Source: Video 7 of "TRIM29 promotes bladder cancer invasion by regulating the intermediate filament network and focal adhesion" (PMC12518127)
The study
The authors use human invasive bladder cancer cell lines, with and without the gene TRIM29 (CRISPR knockout), to ask what TRIM29 does in cell migration and invasion, including its relation to keratin 14 filaments and to focal adhesions, the sites where cells attach to the matrix.

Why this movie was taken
It is one of four movies (Videos 5-8) of focal adhesions in wild-type and TRIM29-knockout UM-UC5 and UM-UC14 cells. The caption does not say which this is; by the order of the earlier movies it is probably wild-type UM-UC14, but this is unsure. Cells express mCherry-tagged paxillin (red), a focal adhesion protein. They were grown on collagen- and poly-L-lysine-coated glass inside a culture insert, which was removed so that they could migrate into the free area. Single panel, confocal, 63x oil objective, seven z slices, one time point every 3 min; the printed clock runs from 0 to about 9 h 59 min. Scale bar 20 µm.

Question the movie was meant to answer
How do individual paxillin-marked focal adhesions behave over time as the cells migrate?

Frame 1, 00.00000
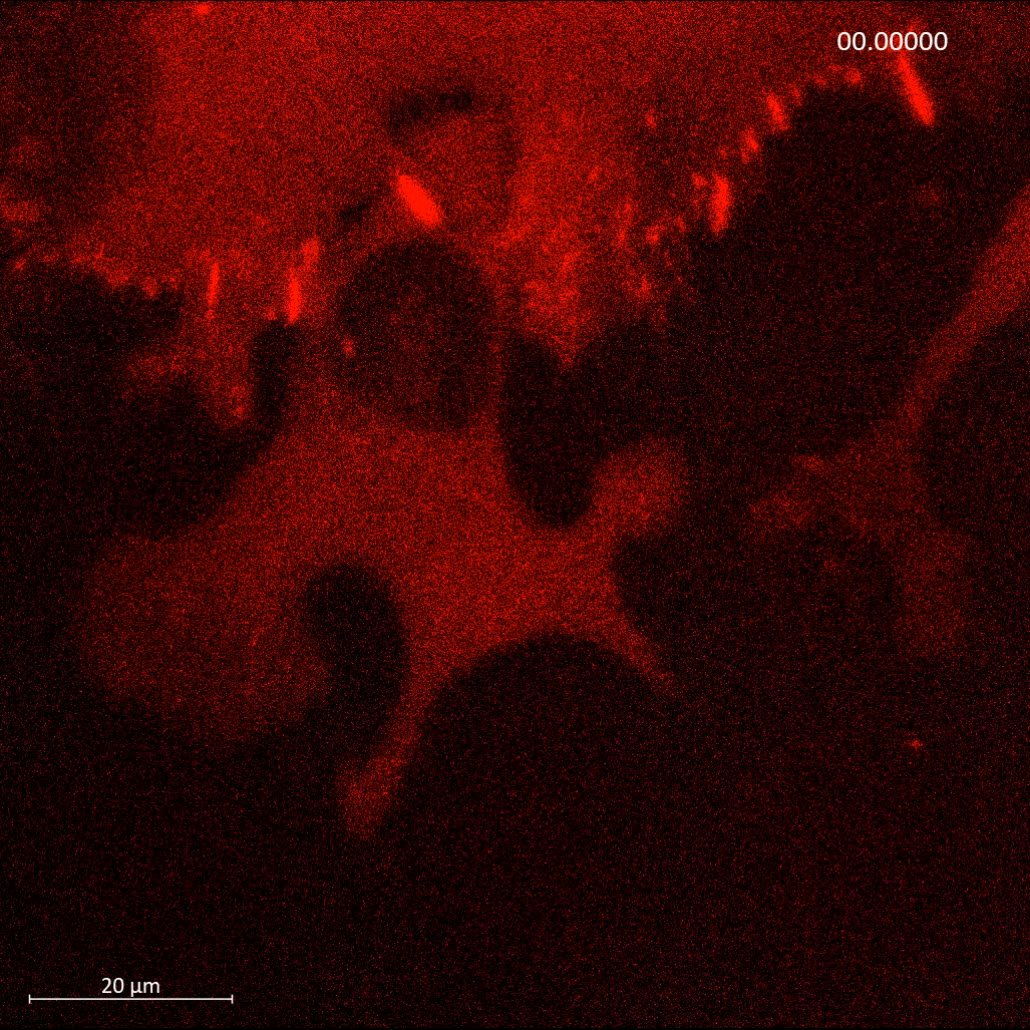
Bladder cancer cells border open, collagen-coated glass that they can crawl into, gripping it through focal adhesions. There, integrins bind matrix outside the cell, while paxillin, talin and other adaptors link them to contractile actin inside. In migrating cells generally, small adhesions form beneath the advancing edge. Some disassemble within minutes; others elongate under actomyosin pull, and adhesions must later release or slide for the cell body and rear to follow. The movie asks how long individual adhesions last here, and whether they grow, slide or dissolve; comparison with the companion movies would test TRIM29's role.

At the start, the upper cell or cells already hold a graded set of adhesions: paxillin forms dots and short streaks along the margin, probably young sites, beside rods about 5-7 µm long pointing roughly across the edge, as expected of mature, tension-bearing sites. A thick plaque lies farther in. The branched cell below carries mostly diffuse, cytosolic paxillin, so it may be weakly attached or partly above the focal plane. Its concave borders between arms suggest cortical tension. The dim, 15 µm round area is probably a nucleus, from which paxillin is largely excluded, though a gap or non-expressing cell is possible. Direction of travel cannot yet be judged.

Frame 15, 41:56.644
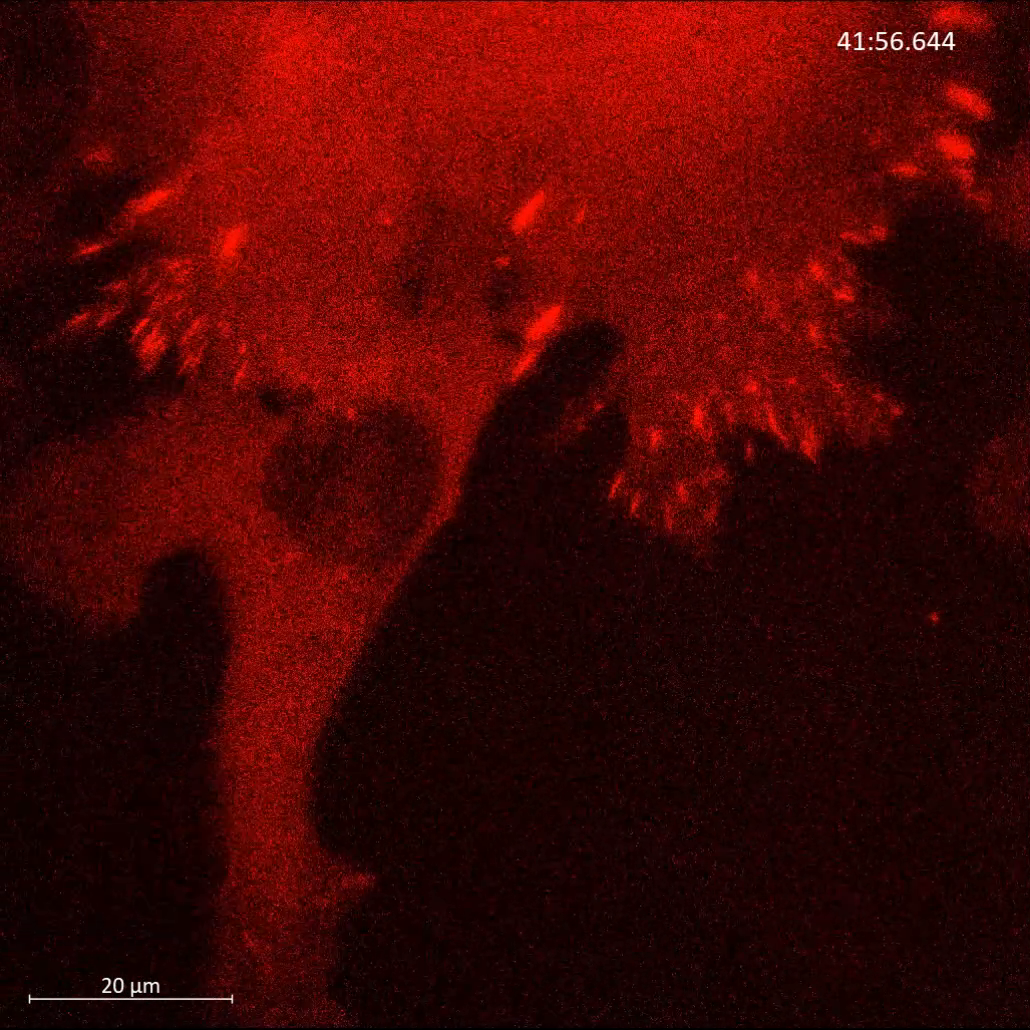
The lower cell meets its neighbours, pulls its arm back, then polarises and crawls into open space while the upper cell renews its grip at the edge. At about 6 to 9 min the sideways arm touches both a lobe of the upper cell and a narrow process from another cell. All three have pulled apart by about 15 min, and the arm and process are gone by about 21 min. That sequence resembles contact inhibition of locomotion, known from neural crest cells (PMC5988567), but one encounter cannot establish it. The lower cell then channels protrusion into one outward process and carries its nucleus roughly 15 µm, supporting the nuclear reading. Its front shows few distinct adhesions, so probably small or weak contacts suffice. Bright rods strengthen along its trailing flank, where tension from the advancing body may reinforce them, although they could belong to the adjoining cell.

In the upper cells, adhesion lifetimes diverge. The thick inner plaque fades by about 21 min, while a rod near the opposite margin lasts all 42 min, thickening and shifting inward a few micrometres, consistent with sliding or with assembly at one end and loss at the other. The lobe that met the arm readvances over many small paxillin sites, probably stabilising the new protrusion.

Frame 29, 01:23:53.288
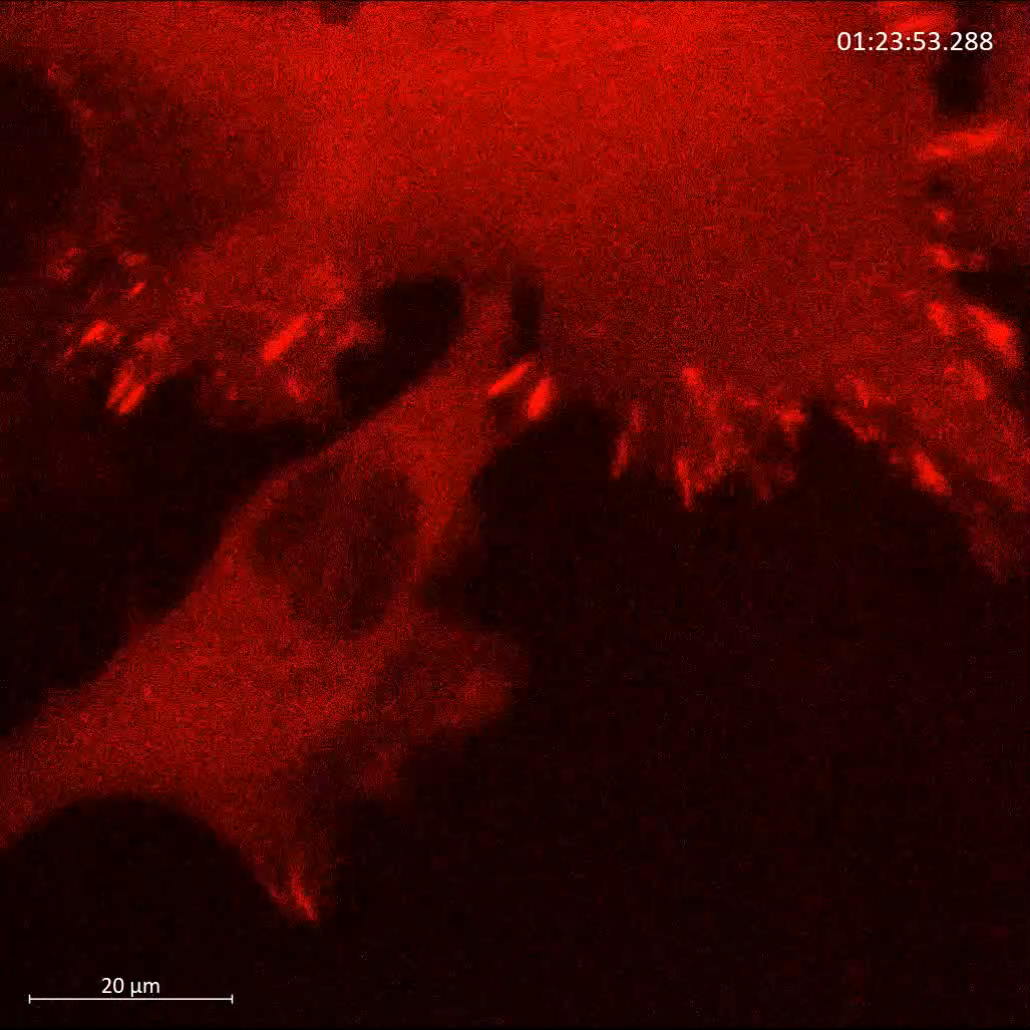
The lower cell abandons its outward process and redirects itself, so my "one outward process" was only a transient polarity. The process narrows and shortens by about 57 min while a broad sheet spreads sideways. The nucleus barely moves until about 69 min, then advances roughly 6 µm and lengthens as the rear thins to a strand beside its neighbour and gaps open between them. Front traction and rear contraction are probably moving it. Paxillin streaks remain at the shrinking arm's tip, suggesting a loaded anchor, while a new lobe spreads beside the nucleus.

The earlier trailing-flank rods fade by about 63 min, and two replacements strengthen and last at least 20 min. These shift a few micrometres toward the upper cells, opposite to the lower cell's travel, so they more likely belong to the upper cell. Another upper-cell rod lasts over 30 min and also shifts inward, consistent with sliding under actomyosin pull. Elsewhere, a spike near 57 min soon withdraws, yet the neighbouring margin advances over new adhesions.

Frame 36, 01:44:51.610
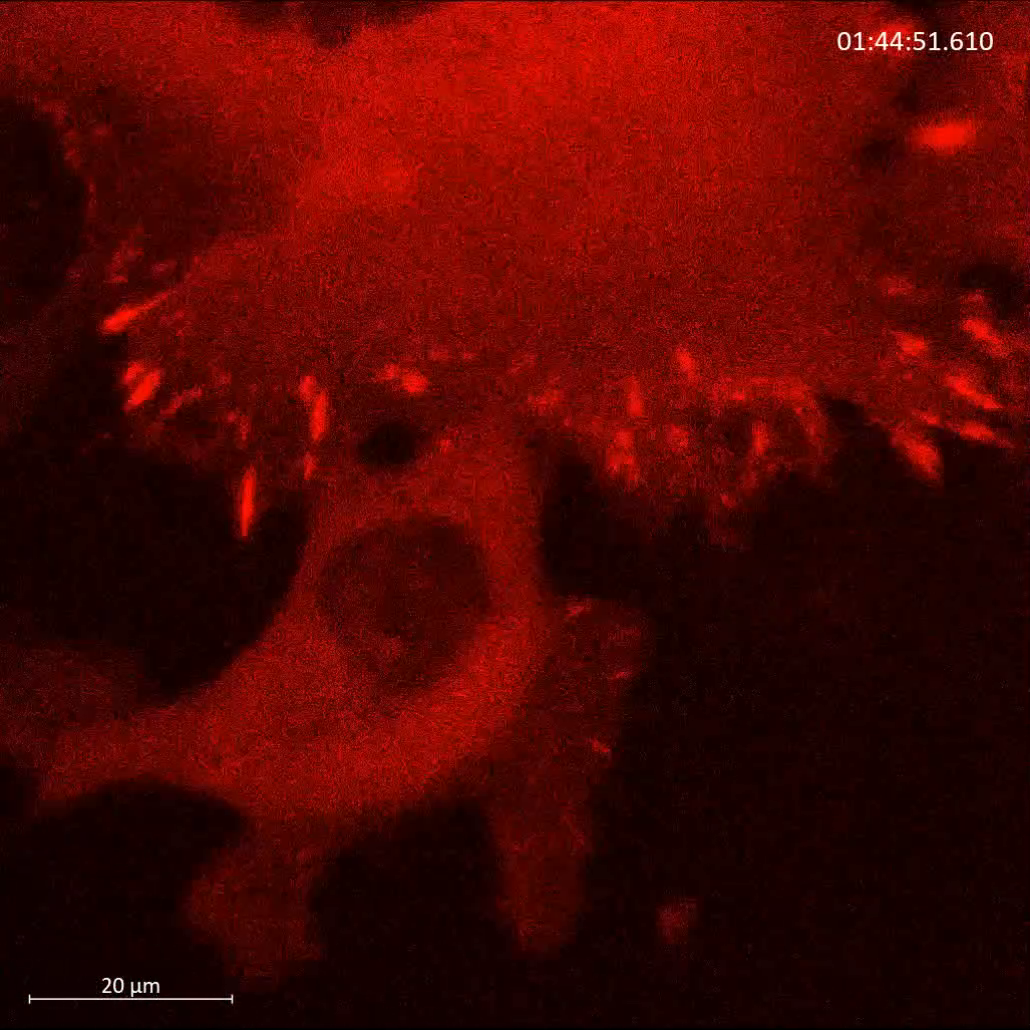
The lower cell redirects itself again, away from its long process, while the upper cells follow into the space it leaves. The lobe beside its nucleus spreads as a dim, thin sheet by about 90 min, then splits into arms, probably as protrusion stalls between them. The loaded anchor disappears as its arm shortens, and only small paxillin streaks mark the new lobes. The nucleus moves about 8 µm and rounds up, suggesting less stretching along the old axis. The rear does not detach, as its strand had suggested: the gaps narrow and the contact broadens, partly because the upper margin advances roughly 10 µm.

Adhesion turnover fits that advance. The paired rods last past 99 min, then largely fade within about 6 min, probably disassembling behind the new edge and supporting their assignment to the upper cell. A new rod appears by 96 min and brightens to about 7 µm without sliding, so maturation here occurs in place, probably under tension. The long-lived far rod shortens.

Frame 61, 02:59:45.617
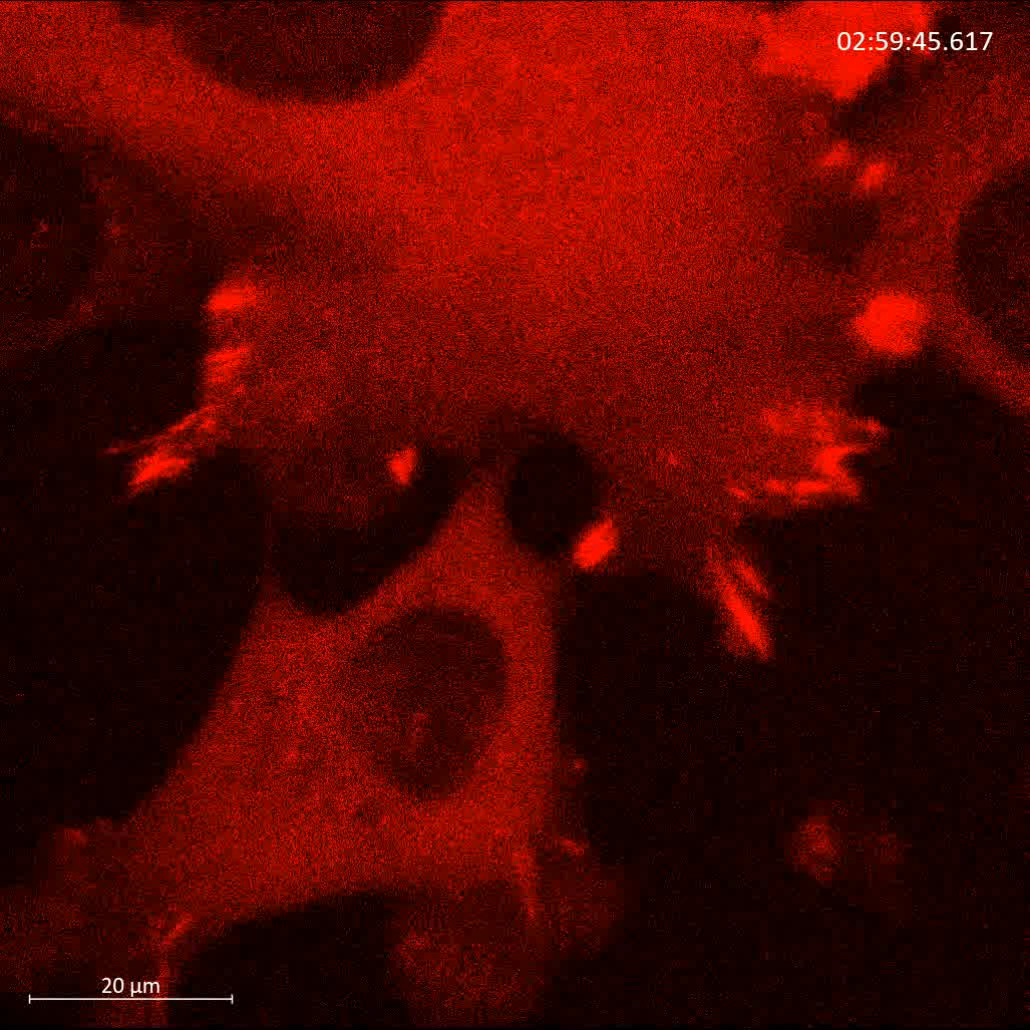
The upper cell shifts from spreading to pulling in, while a neighbour comes up against one flank. Its broad front, dotted with small paxillin sites, advances as a lobe until about 2 h 24 min, then retracts. Most small sites vanish and the survivors gather as thick streaks at the corners of concave margins, as expected where contractile actin arcs concentrate load. The rod that had matured in place is gone by about 2 h 24 min, and that flank later withdraws, so the earlier advance was temporary. On the opposite flank, a neighbour's nucleus is in view from about 1 h 57 min, and the gap between the two cells shrinks. There, one adhesion slides inward roughly 9 µm over 75 min and swells into a plaque about 7 µm across. The far rod also slides inward, but breaks into small spots after about 2 h 36 min. Persistence and stability are therefore separable here.

The lower cell's nucleus makes little net progress until about 2 h 48 min, then moves about 7 µm outward within 12 min as its broad rear contact narrows to a point. Rear release probably freed it. One junctional rod stays on the neighbour's margin, so it probably belongs to the upper cell.

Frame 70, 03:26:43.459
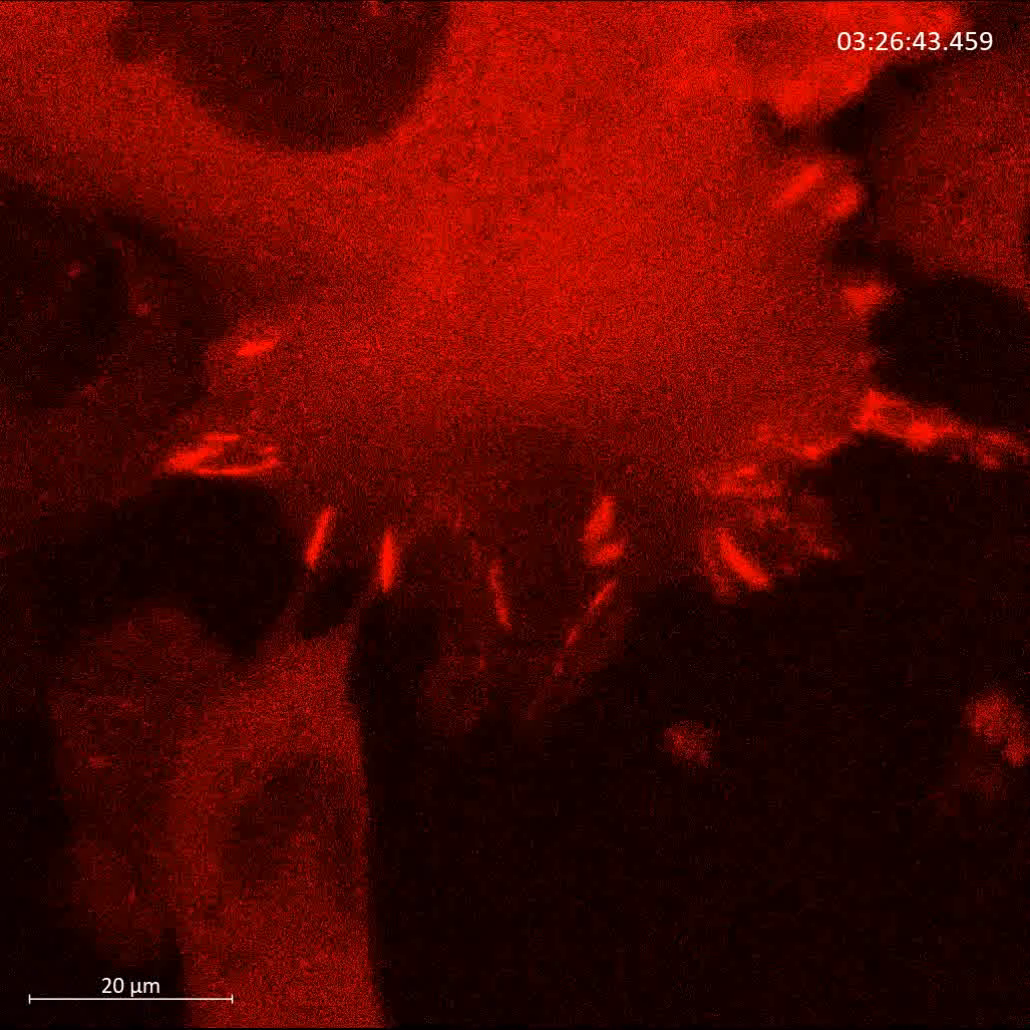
The lower cell hauls its body away while the upper cell advances into the space it vacates. The lower nucleus travels roughly 18 µm and the broad body draws out into a column. The rear narrows to two tethers that still reach the neighbour, so the release I inferred was only partial. By about 3 h 21 min, a thin, dim sheet fans out from the flank and the nucleus veers toward it, suggesting another reorientation.

New paxillin rods form where the tethers meet the upper margin: one by 3 h 06 min, the other by 3 h 18 min. Aligned with the tethers, they probably mature under pull between the cells, though either cell could own them. Beside them, the upper cell pushes out a lobe after about 3 h 12 min, with slender streaks along its path within 12 min. The junctional rod stays behind, supporting its assignment to the upper cell.

On the other flank the neighbour backs away from about 3 h 06 min and bare glass opens beside the large plaque. The plaque stays on the upper cell's edge, so it probably belongs to that cell. It splits into two rods by 3 h 18 min and loses more than half its paxillin signal by 3 h 27 min. Even a big, long-lived adhesion can thus be lost in about 20 min; release of load from the neighbour could have triggered it.

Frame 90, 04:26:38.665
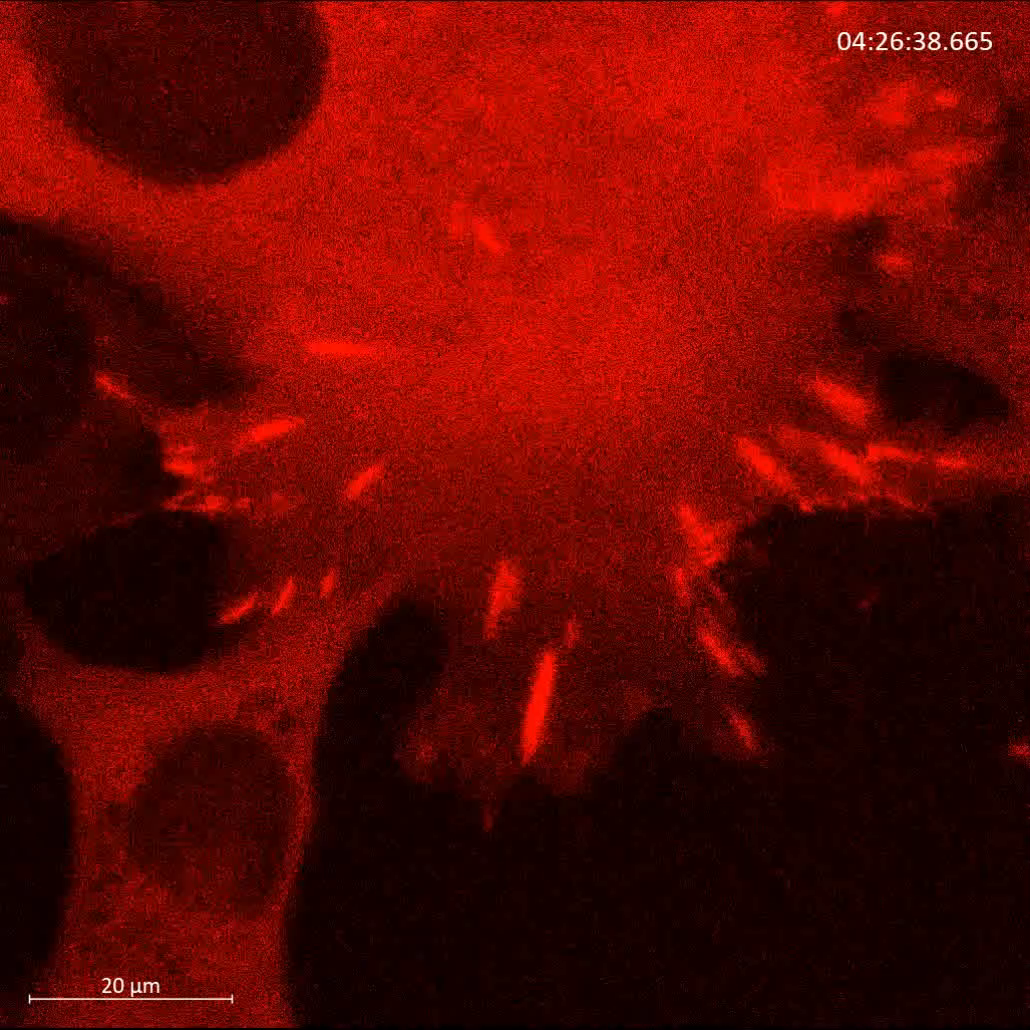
The upper cell keeps its front anchored while it spreads sideways. A new paxillin rod appears at the front by 3 h 45 min and lengthens to about 11 µm. Its outer end barely moves while its inner end extends toward the cell centre, suggesting growth along a tensed stress fibre. The older front rod beside it strengthens, then mostly disappears by about 4 h 18 min, so load may have passed to the newer anchor.

Flank rods instead slide inward. One that was about 4 µm long at 3 h 27 min travels about 8 µm toward the cell centre and grows to about 7 µm, so sliding and growth coincide. One tether rod travels about 7 µm into the upper cell, supporting its assignment there; the other disappears by about 3 h 57 min. The front anchor holds still meanwhile, so this is true sliding within the cell. After 4 h 06 min, a lobe with fresh paxillin streaks closes the gap beyond the sliding rods, and the nucleus has moved about 10 µm that way. At the opposite corner, irregular paxillin patches resolve into separate, near-parallel rods, probably as contractile bundles align.

The lower cell's escape stalls: its nucleus gains no outward distance, shifting about 8 µm sideways, and its tethers give way to a broad contact.

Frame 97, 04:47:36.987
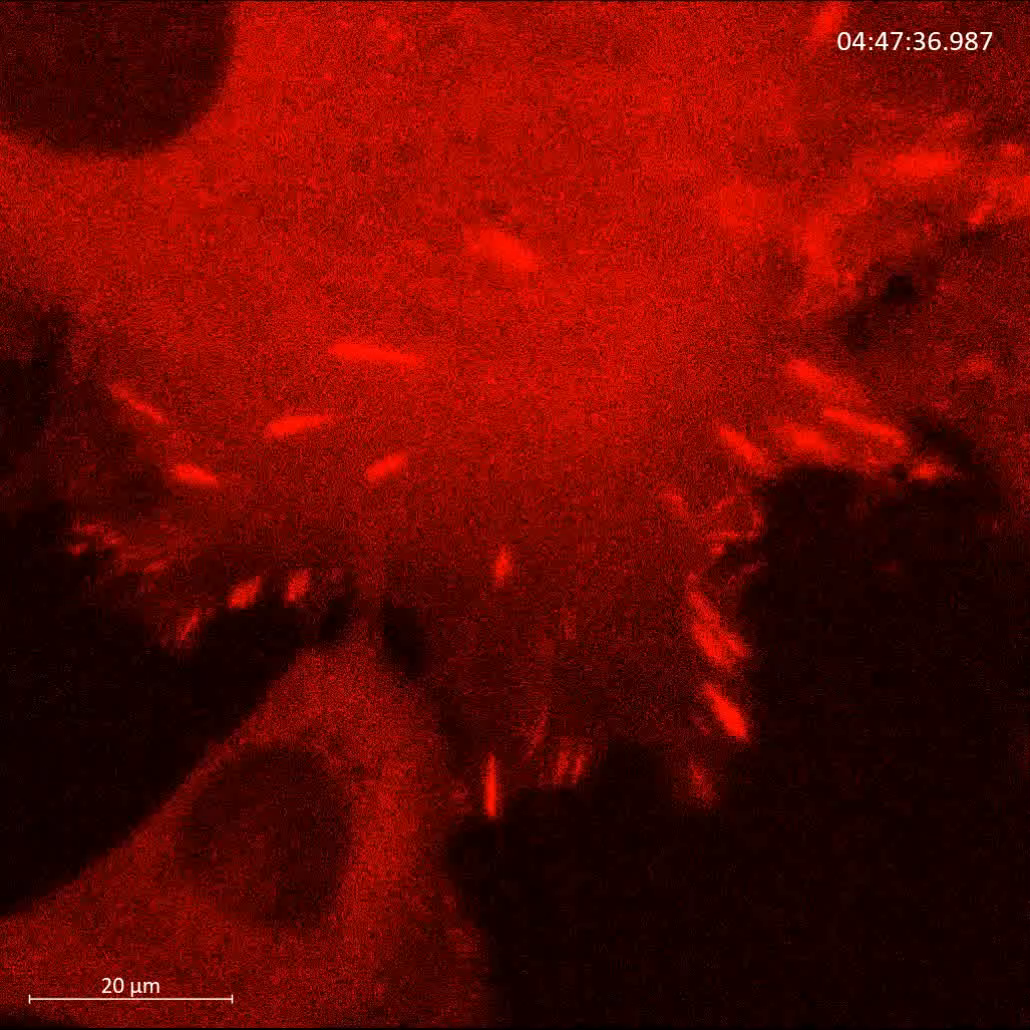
The upper cell hands its grip from one front anchor to others. The 11 µm rod stays strong until about 4 h 35 min, then dims, frays and almost vanishes by 4 h 48 min, so even a well-grown, nearly stationary adhesion disassembles within minutes. Meanwhile a small paxillin spot nearer the margin, faint at 4 h 27 min, grows into a rod about 6 µm long, and short streaks form beside it, probably sharing the load.

The upper nucleus travels about 9 µm toward the flank where lobes fill gaps and lay down fresh streaks. Rods inside that flank slide inward another 2-3 µm, opposite to nuclear travel, so they are not simply carried with the cell body. The innermost, which began as the 4 µm flank rod, now reaches about 9 µm. An irregular patch also becomes a discrete rod.

The lower cell reorients again: its side arm retracts, its nucleus shifts roughly 5 µm toward a dim sheet that bridges to the upper front (either cell could own it), and its broad contact thins to a narrow neck. Junctional rods remain on the upper margin as a gap opens, so they probably belong to the upper cell.

